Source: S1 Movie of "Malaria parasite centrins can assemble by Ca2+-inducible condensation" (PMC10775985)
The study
Centrins are small calcium-binding proteins found at eukaryotic centrosomes. The authors study how they gather at the centriolar plaque, the centriole-free centrosome of Plasmodium falciparum, using purified proteins and imaging of parasites growing in human red blood cells.

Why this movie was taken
It is one of two live super-resolution (STED) movies of centrin in a region too small for ordinary light microscopy to resolve. The parasites (NF54 strain) carry a plasmid expressing centrin 1 fused to a Halo tag (PfCen1-Halo), labelled with the dye MaP-SiR-Halo (green). DNA is stained with SPY505-DNA (blue). One panel shows the centriolar plaque region of a parasite, in a single optical slice at 37°C, deconvolved and with linear bleaching correction. One frame per second; the printed clock runs from 0 to 14 s. The caption gives a 100 nm scale bar, but none is visible in the first and last frames.

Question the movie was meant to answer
Over seconds, does the centrin signal at the centriolar plaque keep or change its shape, size and position, and in what way?

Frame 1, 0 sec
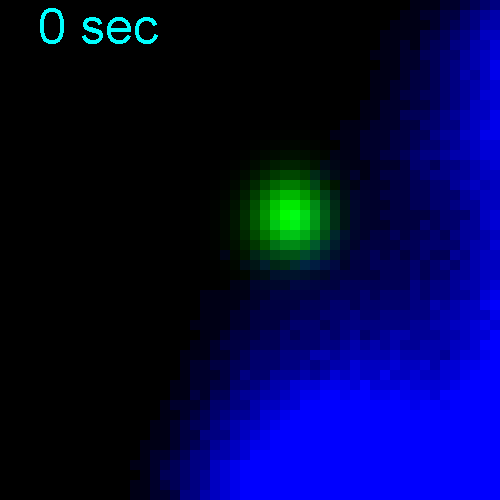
In a blood-stage *Plasmodium falciparum* parasite, the centriolar plaque organises the mitotic spindle without centrioles. From other work, it spans the intact nuclear envelope: an outer, cytoplasmic part holds the centrins, and an inner, chromatin-poor nuclear part nucleates microtubules. Nuclei divide repeatedly inside the red blood cell before daughter parasites form, so each nucleus depends on this organiser. Centrins bind calcium through EF-hands and can self-associate, but how they gather here without a centriole is unclear.

Here PfCen1-Halo is concentrated in one compact, nearly round focus at the nuclear edge, with little detectable signal around it. The focus faces an indentation in the DNA stain, where a weakly stained zone separates it from dense chromatin. That arrangement fits an outer centrin pool over the chromatin-poor inner plaque, although neither the envelope nor microtubules are labelled. No second focus lies in this slice, so the plaque is probably unduplicated, or its partner lies outside the view.

The coming seconds test how stable this assembly is. A rigid scaffold should hold its form, whereas a liquid-like assembly could deform, or stay round while exchanging molecules. Roundness alone cannot decide, since residual blur also rounds a small object.

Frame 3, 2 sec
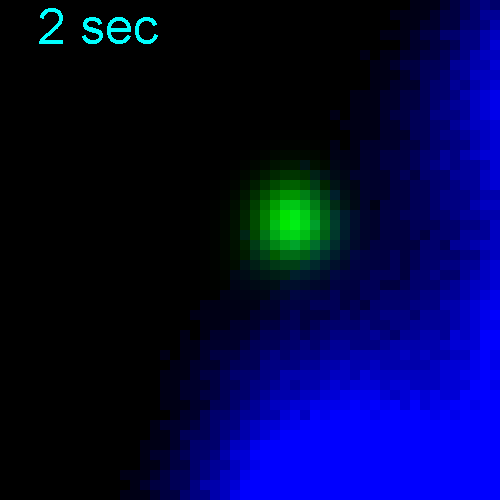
The centrin assembly holds together as a single unit over these two seconds. PfCen1-Halo stays in one compact, nearly round focus at the same site beside the nucleus, with no splitting, no protrusion and no spread into the surroundings. Its outline and peak vary only by small frame-to-frame flicker, so no deformation can be claimed. This suggests that the centrins are retained at the plaque by binding to each other or to an anchor. It does not separate a solid scaffold from a condensate, because individual molecules could exchange without changing the total signal.

The densest DNA signal beside the plaque recedes slightly, but the faint nuclear margin stays where it was. The centrin focus has shifted toward the nucleus by about a tenth of its own width, a similar small amount. Chromatin sliding beneath a fixed plaque is therefore only one option; DNA-dye fading, which pulls in the bright border without moving the nucleus, explains it at least as well. The weakly stained zone between them persists, consistent with the chromatin-poor inner plaque.

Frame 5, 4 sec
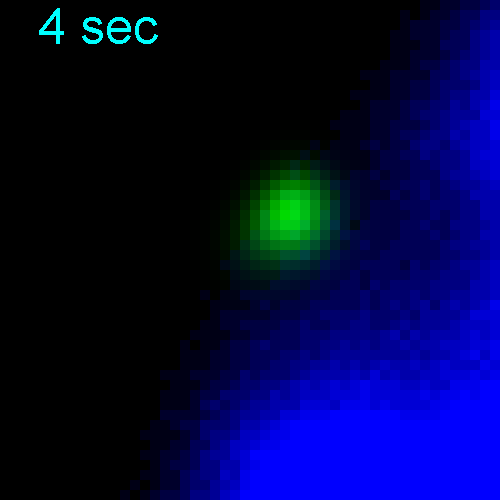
The centrin assembly stays whole and anchored, but its outline begins to lose symmetry. PfCen1-Halo, nearly round at 2 s, gains a faint shoulder along the nuclear edge at 3 s. By 4 s the focus is oval on that side, nearly a fifth longer than wide, and its peak is a little dimmer. Because the shoulder persists and grows across two frames, it is a better candidate for real deformation than the earlier flicker. Centrins may be rearranging within a pliable assembly, or the plaque may be tilting as the envelope moves. The stretch adds only about a tenth to the length of the focus, however, so a small focus shift or noise sharpened by deconvolution could also produce it. The summed signal of the focus is unchanged, so the dimmer peak reflects spreading and gives no evidence that centrin is leaving.

Dense chromatin signal keeps receding slightly on the nuclear side of the weakly stained zone, while the middle of the DNA slope and the faint margin hardly move. The nucleus is therefore not drifting as a whole. Fading of the DNA dye would flatten the DNA signal in this way, so local chromatin movement is not the favoured reading.

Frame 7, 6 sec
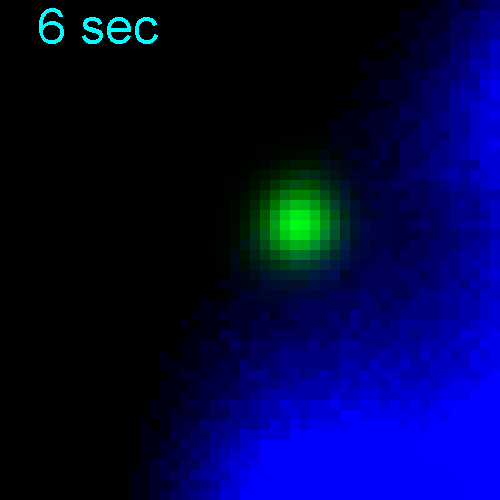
The centrin assembly regains a compact, round form. The PfCen1-Halo shoulder along the nuclear edge weakens at 5 s and is gone by 6 s, when the focus is nearly circular and its peak is brighter. The peak rises as the focus narrows, while its summed signal changes by only a few percent, so the dip at 4 s was the same signal spread wider. A pliable, cohesive assembly could deform and relax this way, as surface tension would make a liquid droplet do. A fixed structure tilting, or moving slightly in and out of focus, could look the same, and the change is small relative to the size of the focus.

The focus also moves toward the nucleus, by nearly a fifth of its width. The faint nuclear margin does not follow; if anything it lies slightly farther out. The plaque may therefore have shifted a little relative to the nuclear surface, as it could if the envelope dimpled or tilted beneath it, although the move is small enough for the vanished shoulder or a focus change to contribute. The dense DNA border advances slightly at 5 s and retreats at 6 s, so its withdrawal is not steady.

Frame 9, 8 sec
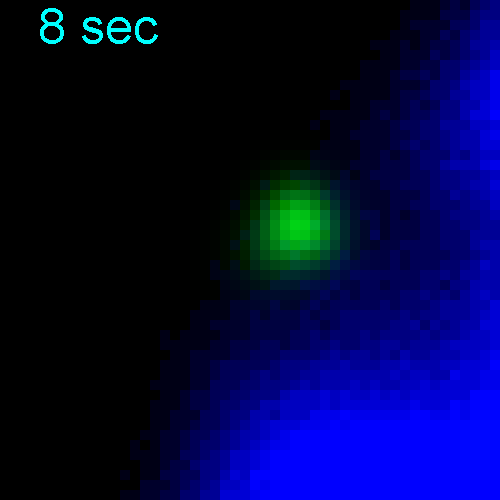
The centrin assembly keeps its place but again loosens its outline. PfCen1-Halo remains compact and round at 7 s. By 8 s its peak is dimmer and the focus is slightly broader and less symmetric, with faint signal extending along the nuclear edge. This resembles the change at 3–4 s, so the assembly may be fluctuating reversibly around a compact form, as a pliable, cohesive body would, rather than growing or coming apart. It shows no splitting or shed fragment, and the dimmer peak with a wider footprint does not require centrin loss.

The nucleus offers a competing explanation. By 8 s the dense DNA has drawn back slightly and the weakly stained zone looks wider, while the faint outer margin reaches a little farther out. A small tilt or focus change would soften both labels together, so the shape change cannot yet be assigned to centrin itself. The peak barely moves, so the plaque remains anchored.

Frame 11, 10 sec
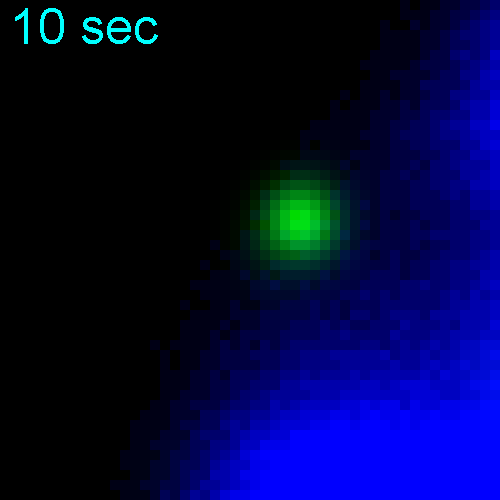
The centrin assembly returns to a compact, round form for a second time. At 9 s the faint PfCen1-Halo signal along the nuclear edge has receded, but the focus is still dim and slightly elongated, now leaning toward the nucleus. By 10 s it is nearly circular with a brighter peak, though less bright than at 7 s. The distortion changed direction before it disappeared, which looks more like fluctuation around a rounded state than progressive growth or the start of duplication. A cohesive, liquid-like assembly could behave this way, but the changes are small, and noise or a fixed body rocking slightly could mimic them.

The summed signal of the focus does not recover with its shape. It keeps falling slightly while very faint signal appears over the dense chromatin. Bleaching correction holds the image total constant and so lifts dim background as the focus bleaches; this slow trade cannot be read as centrin leaving the plaque, nor does it rule out a small loss.

The dense DNA beside the plaque, farther along the nucleus, weakens at 9 s and does not recover with centrin at 10 s, while the main chromatin mass holds its place. This slightly weakens the shared focus change I proposed at 8 s, though the two labels may lie at different depths. The plaque stays anchored at the nuclear edge.

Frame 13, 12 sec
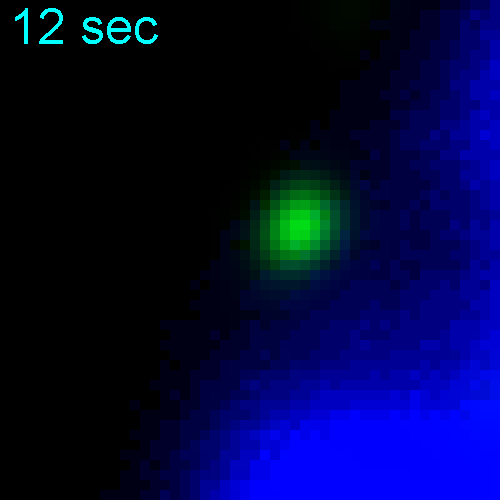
The centrin assembly leaves its rounded state for a third time but stays whole. PfCen1-Halo, nearly circular at 10 s, is oval by 11 s, stretched roughly along the nuclear edge on the side nearer the main chromatin mass. At 12 s it is still just as oval, about a fifth longer than wide, along the same axis; it is slightly narrower and has not yet relaxed. Its peak changes little and it stays within about a sixth of its width of the same site. A stretch that lasts two frames, like the one at 3–4 s, is harder to dismiss as noise in one image. Repeated distortion without net growth or splitting suits a cohesive, pliable assembly, perhaps liquid-like. The stretch tends to follow the nuclear edge, so a fixed plaque rocking with the envelope remains possible.

The weakly stained zone persists and the main chromatin mass holds its place, with only small fluctuations at its border.

A very faint PfCen1-Halo patch appears at 12 s farther along the nuclear margin, separated from the focus. Patches of similar faintness now also lie over the dense chromatin, so it is more likely background lifted by bleaching correction than centrin shed from this plaque. The edge of another centrin pool remains possible.

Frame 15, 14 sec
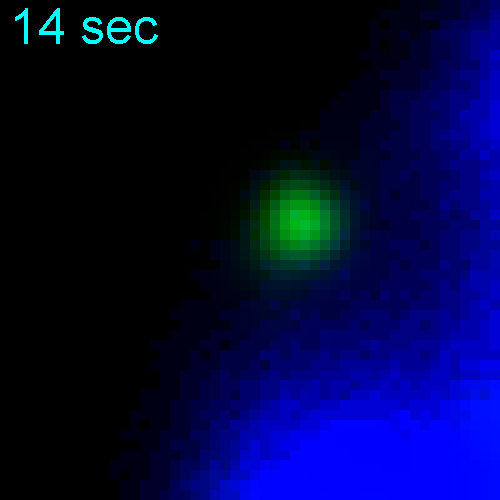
The centrin assembly ends the movie as it began: one compact focus anchored at the nuclear edge. PfCen1-Halo rounds up at 13 s into one of its most circular outlines, with little change in peak. At 14 s it is dimmer and slightly broader, yet still nearly round and at its recent site. The faint patch seen at 12 s has gone from its place at 13 s, while other faint patches come and go over the nucleus, so it was probably amplified background and not centrin shed from the plaque.

The DNA offers little support for a shared focus change at 14 s: the dense border stays where it was at 13 s and the faint margin spreads only slightly. Broadening explains most of the lower peak, and the rest continues the slow fall in the summed signal of the focus. Because bleaching correction keeps the image total constant while background rises, that fall may be only bleaching; true centrin loss is neither shown nor excluded.

Over 14 s, the centrin pool shows small, reversible shape changes without net growth or splitting, and a net shift of about a fifth of its width toward the nucleus. That suits a cohesive, pliable, perhaps liquid-like assembly held at the plaque. Proof would need evidence of molecular exchange or fusion, because a rocking solid body imaged near the resolution limit could look similar.

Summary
In this blood-stage parasite, PfCen1-Halo marks one compact focus beside the nucleus. A weakly stained zone separates it from dense chromatin, matching the layout known from other work: centrins in the outer, cytoplasmic part of the centriolar plaque and microtubule nucleation in the chromatin-poor nuclear part (PMC8473725). Neither the nuclear envelope nor microtubules are labelled here.

The focus is nearly round at 0–2 s, becomes asymmetric at 3–4 s and is round again by 6 s. It broadens at 8 s, leans toward the nucleus at 9 s, rounds up by 10 s, is oval at both 11 and 12 s and is round again at 13 s. At 14 s it is nearly round but has its dimmest peak. Its net displacement is about a fifth of its width toward the nucleus, mostly reached by 6 s, without splitting or lasting growth. The bright DNA border recedes while the faint outer margin spreads and the middle of the DNA slope stays put.

The centrins are therefore held together and anchored over seconds. Attraction between centrins, an anchoring partner, or both could do this; the movie does not show molecular exchange.

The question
The movie answers this partly. Centrin clearly keeps one compact, roughly round assembly of similar size in nearly the same place: compare 0, 10 and 14 s. In its rounder frames the focus is about 4–8% longer than wide; at 4 s and at 11–12 s this reaches about 20%, each time followed by recovery. Such reversible departures suggest a pliable, cohesive assembly, perhaps a condensate. They lengthen the focus by only about a tenth, so tilt, focus shifts, noise or deconvolution could produce them. In the companion movie of another focus, the signal is far more stretched, often about twice as long as wide, and changes from second to second, so this focus is the quieter, rounder case. The summed signal of the focus holds steady within about 3% to 7 s, then slowly falls. Bleaching correction keeps the image total constant while faint background rises, so brightness here cannot show whether centrin was lost. No fusion, fission or exchange is seen. Persistent roundness is compatible with a liquid-like state but does not prove it, and absolute size cannot be measured without a visible scale bar.

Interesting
1. The DNA gradient beside the plaque flattens over 14 s: its bright border recedes while its faint margin spreads. Chromatin loosening is possible, but confidence is very low. Bright DNA also fades in the companion movie, where even the empty background brightens, so dye fading and bleaching correction are the likelier cause. Fast volumetric imaging with a tagged histone and an envelope marker would test it.

2. The centrin focus stretches along the nuclear edge at 3–4 and 11–12 s, although at 9 s it leans toward the nucleus. An envelope attachment could guide its deformation. Confidence is low. Shape fluctuations should be compared with fixed parasites and with an envelope or plaque marker in many cells.

3. Almost no PfCen1-Halo is detectable around the focus at the start, suggesting strong partitioning into the plaque. Faint signal emerging over the nucleus later, about a tenth of the image total by 14 s, shows that a dim pool or background had been hidden below the display range. Confidence is moderate for local enrichment but low for its mechanism. Raw intensities across expression levels, with photobleaching recovery, would help distinguish condensation from saturable binding.

